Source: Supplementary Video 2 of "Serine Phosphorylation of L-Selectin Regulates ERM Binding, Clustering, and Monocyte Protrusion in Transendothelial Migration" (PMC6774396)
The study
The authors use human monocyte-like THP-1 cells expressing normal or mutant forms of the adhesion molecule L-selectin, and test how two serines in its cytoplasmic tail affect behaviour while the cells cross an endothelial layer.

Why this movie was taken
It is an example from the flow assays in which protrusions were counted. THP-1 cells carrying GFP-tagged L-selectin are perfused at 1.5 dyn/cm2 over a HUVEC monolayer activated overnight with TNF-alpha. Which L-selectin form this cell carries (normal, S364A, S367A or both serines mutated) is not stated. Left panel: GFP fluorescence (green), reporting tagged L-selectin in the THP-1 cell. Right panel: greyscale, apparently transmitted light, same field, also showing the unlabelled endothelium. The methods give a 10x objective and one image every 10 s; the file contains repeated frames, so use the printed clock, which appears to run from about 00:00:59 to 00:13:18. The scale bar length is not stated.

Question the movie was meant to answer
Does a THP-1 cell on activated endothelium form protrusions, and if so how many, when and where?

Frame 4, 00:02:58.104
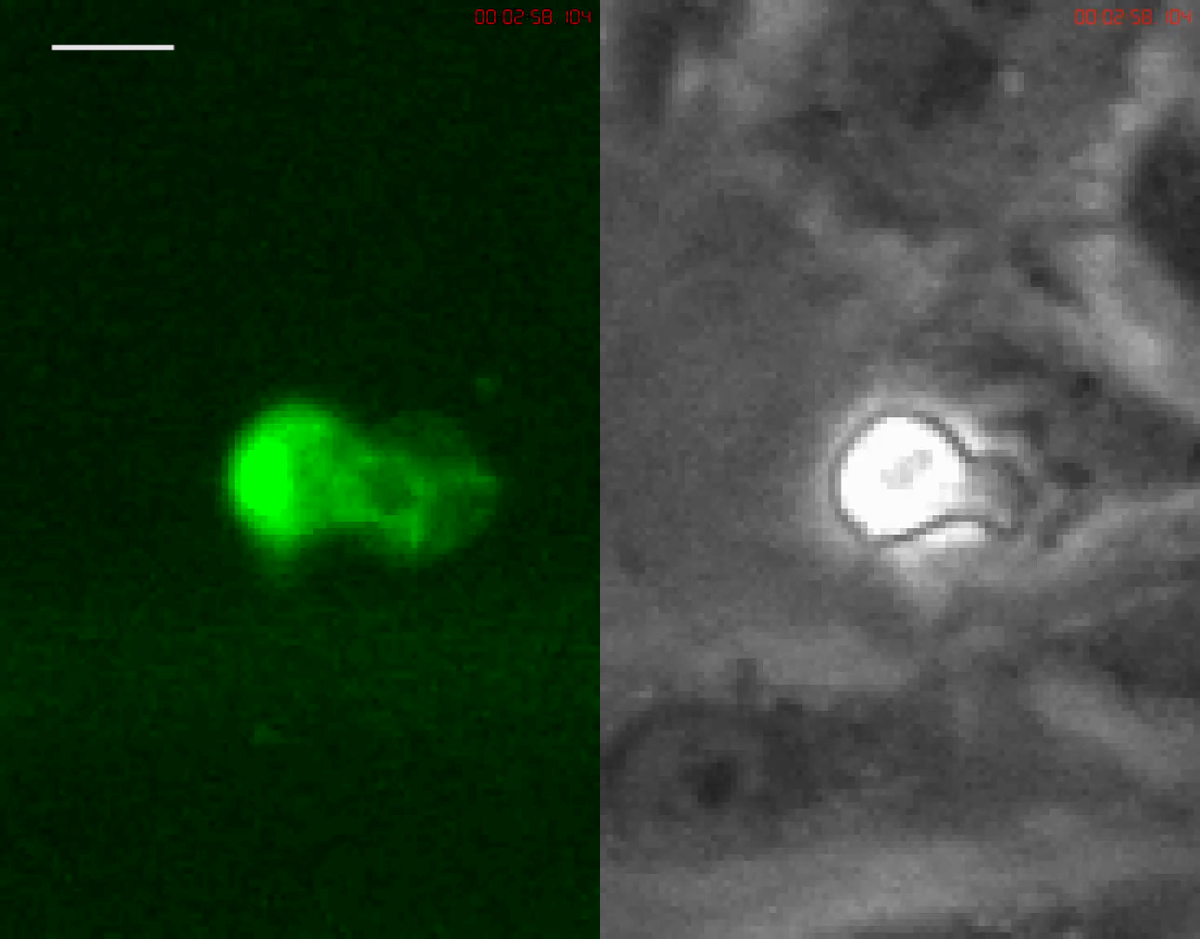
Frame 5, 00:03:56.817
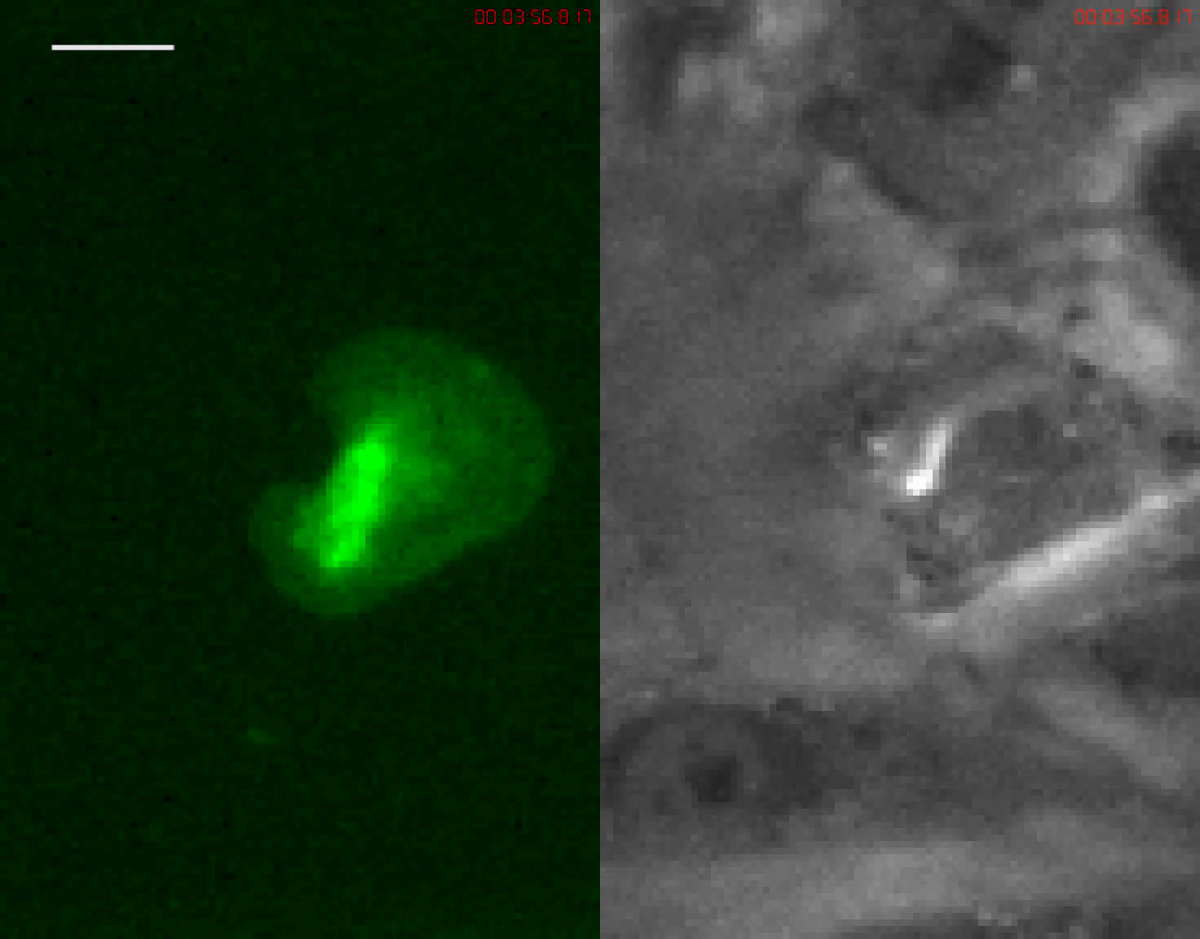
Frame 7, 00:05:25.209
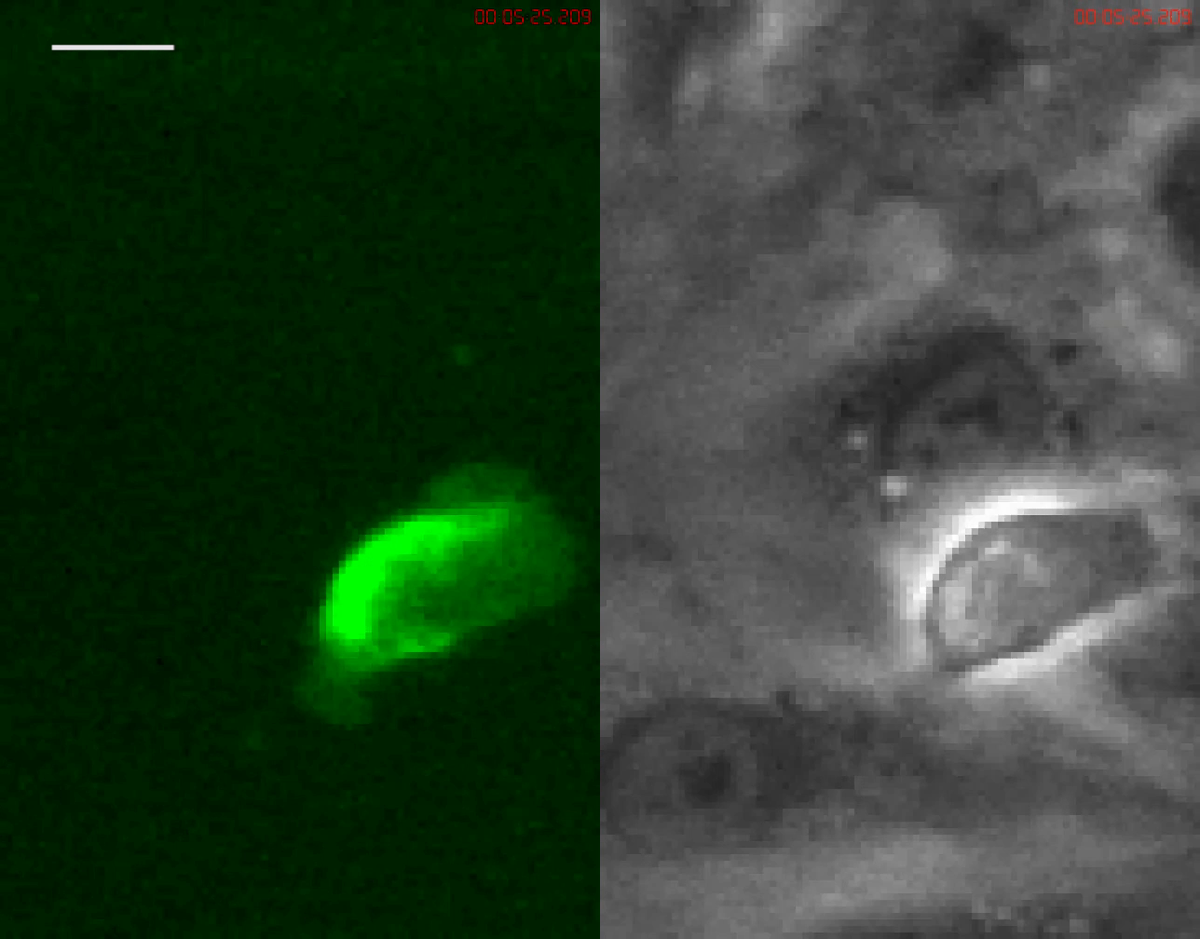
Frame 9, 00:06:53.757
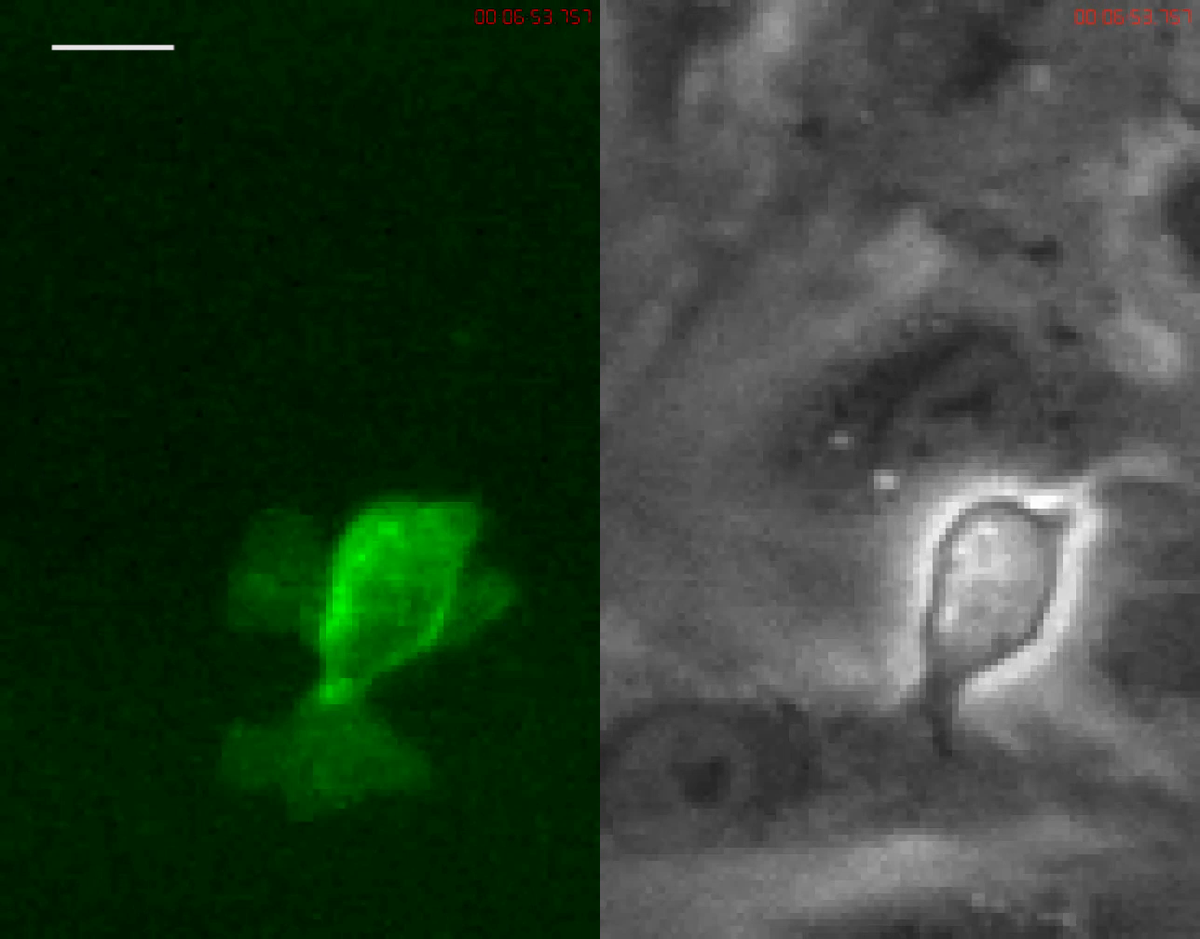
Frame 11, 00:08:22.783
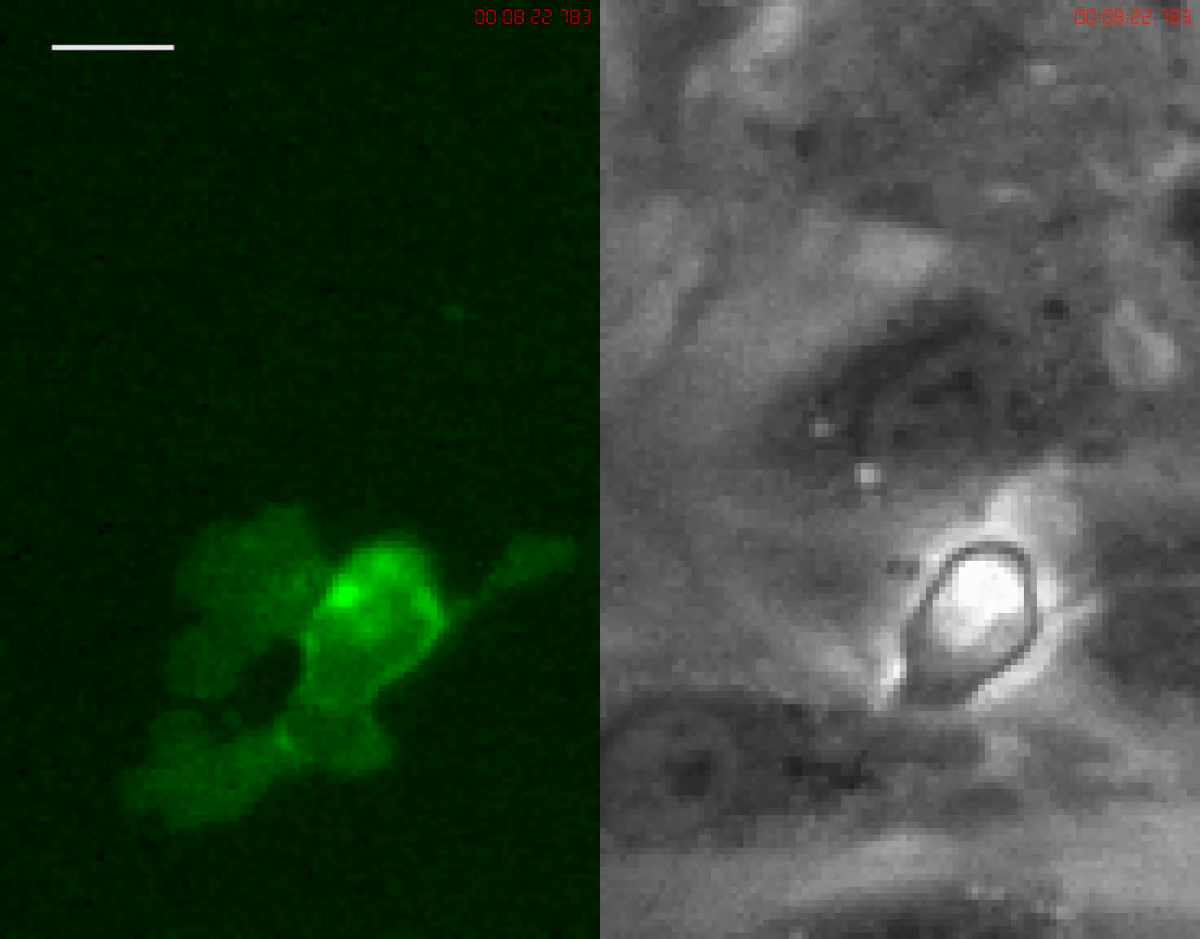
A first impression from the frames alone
L-selectin-GFP gathers into a bar, becomes a trailing crescent, then evens out as new lobes spread, with little loss of total signal. Frames: the bar at 03:57 to 04:26 becomes a crescent on the retreating side at 05:25 to 05:55, then weakens as lobes spread by 06:54. The earlier notes put the loss at about 40% in the brightest region but only a few per cent over the whole cell. Inference: the bright zone may be a folded membrane reservoir that unfolds to supply lobes, or L-selectin held at the rear by its cytoskeletal linkage and then released. The second reading would bear on how the tail serines control polarity. Total GFP alone cannot exclude ectodomain shedding if the tag is on the tail.

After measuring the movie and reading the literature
Bright L-selectin patch drains as lobes spread
In one monocyte-like cell a bright one-sided zone of tagged L-selectin dims as thin lobes spread while the total signal stays nearly constant, as expected if surplus membrane moves from the body into the lobes, but without a plain membrane marker this cannot be told from movement of L-selectin itself.

The decisive test cannot be run: no movie carries a neutral membrane marker, and the genotype is unstated. Cause is therefore open. What follows concerns three measured cells, one per movie.

In 3 of 3 cells the bright body dims as lobes spread while total signal changes little, with variation of 4-6%. Only 1 of 3 shows a clear bar followed by a crescent. In that cell the bar lies beside a phase-bright ridge while the cell is flat; the crescent appears when the cell draws together, then fades as lobes emerge. The body was already bright on one side on arrival, so the pattern need not be a new gathering.

I traced the body on the phase image, independently of fluorescence. Between frames 8 and 10 its share of the signal drops from 0.76 to 0.50 and its absolute signal by 40%, while the whole cell loses 9%. Lobes keep a nearly constant brightness, median 34-43 in frames 4-18. Labelled membrane leaving a body store to build uniform sheets fits this best.

Several results limit that reading. Up to 8% of cell pixels are clipped at frames 7-8, so losses are minimum values, and a 10% rise in total between frames 6 and 7 is unexplained. Brightness does not simply follow area: the correlation is -0.77 overall in Video 2, but -0.06 after frame 9, and only one of seven shrinking steps across the movies shows a large brightness rise. Simple height is also a poor account: the frame 8 body is larger, yet brighter per pixel, than the later body, without looking taller in phase. The lost brightness therefore looks more like surplus than compactness, but folding itself is not seen.

The 'retreating side' label is only partly right. The frame 7 to 8 retraction is almost all opposite the crescent, and new area at frame 9 appears on its side and below. That weakens a fixed rear anchor, as does later side-to-side asymmetry at frames 13 and 15. An L-selectin-specific linkage is not excluded. Shedding cannot be judged because GFP is on the C-terminal tail.

The source paper uses the movie to illustrate protrusion number. Fig 6A shows the late appearance; Figs 2 and 3 measure clustering in fixed cells; Figs 1, 7 and 8 add no time course. The nearest known work shows wrinkled membrane supplying neutrophil spreading (PMC5575107); the same group's paper describes uropod and pseudopod L-selectin (PMC6051341).

What remains is one live example of a known kind, of low interest until imaged unsaturated beside a membrane dye.

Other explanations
1. Height or projection alone, with no surplus (about 20%). For: flat cell at f5-6 is dimmer than at f4 and f7; widefield 10x. Against, from the added test: the f8 body is larger than the f10 and f17-18 bodies (22,161 v. 17,862, 14,802 and 15,677 px) yet brighter (133 v. 99, 110, 107), and its phase interior is darker (152 v. 165-184), giving no sign it is taller (phase is a weak height proxy).
2. L-selectin specifically held by ERM linkage, then released (about 12%). For: one-sided ratio at least 2.2 at f7-8; literature reports L-selectin-ezrin FRET in uropods. Against: crescent faces away from the f7-f8 retraction, later growth occurs on its side, and nothing separates L-selectin from membrane.
3. Saturation, focus or collection artefact as main cause (about 7%). For: clipping at f7-8; total rises 10% from f6 to f7. Against: clipping understates the dimming; unsaturated f6 and f10 totals agree.
4. Bleaching or GFP loss (about 1%). Against: f6 and f18 totals agree. Ectodomain shedding itself is untestable because the tag is C-terminal. Display gamma is unknown.

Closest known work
NEAREST: PMC5575107 (opened): living neutrophils carry wrinkled membrane, about 2.56-fold area, that smooths during spreading and phagocytosis. Same: body surface as membrane store for spreading. Differs: neutrophils, DiI and subdomain FRAP; no L-selectin or transmigration. Left as new: only a one-cell live example of a one-sided bright L-selectin zone draining during protrusion.
PMC6051341 (opened): same group and assay; L-selectin in uropods and pseudopods, ezrin binding high in uropods, moesin binding rising in pseudopods. Differs: interaction measurements, not live total intensity.
PMC6527602 (opened): review; L-selectin anchored on microvilli; E-selectin-driven clustering brings it with ADAM17 to the neutrophil uropod. Differs: cell and stimulus.
PMC6774396 (source, opened).
PMC6471475, PMC2671458, PMC3619129: abstracts in search only, on neutrophil spreading and uropod proteins. The group's 2015 shedding paper was not returned.

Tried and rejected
My first reading, that brightness simply tracks compactness or thickness, was narrowed after tests in checks: no area relation at f9-18, and a smaller later body is dimmer. Whole-panel totals were replaced by masks with local background. The a check mask leaked at f12 (area 114,650) and was redone; its Video 3 run crashed and was redone. Centroid offset in the body did not single out the crescent: 0.08-0.09 at f7-8, 0.07-0.09 at f13-18. Video 4 f16 is a mask outlier (12,384 px). Crescent-as-rear failed in part. Hand outlines are approximate, and f7's right end is poorly bounded, so f8 was used. Cap and rear-reservoir searches found no matching report.

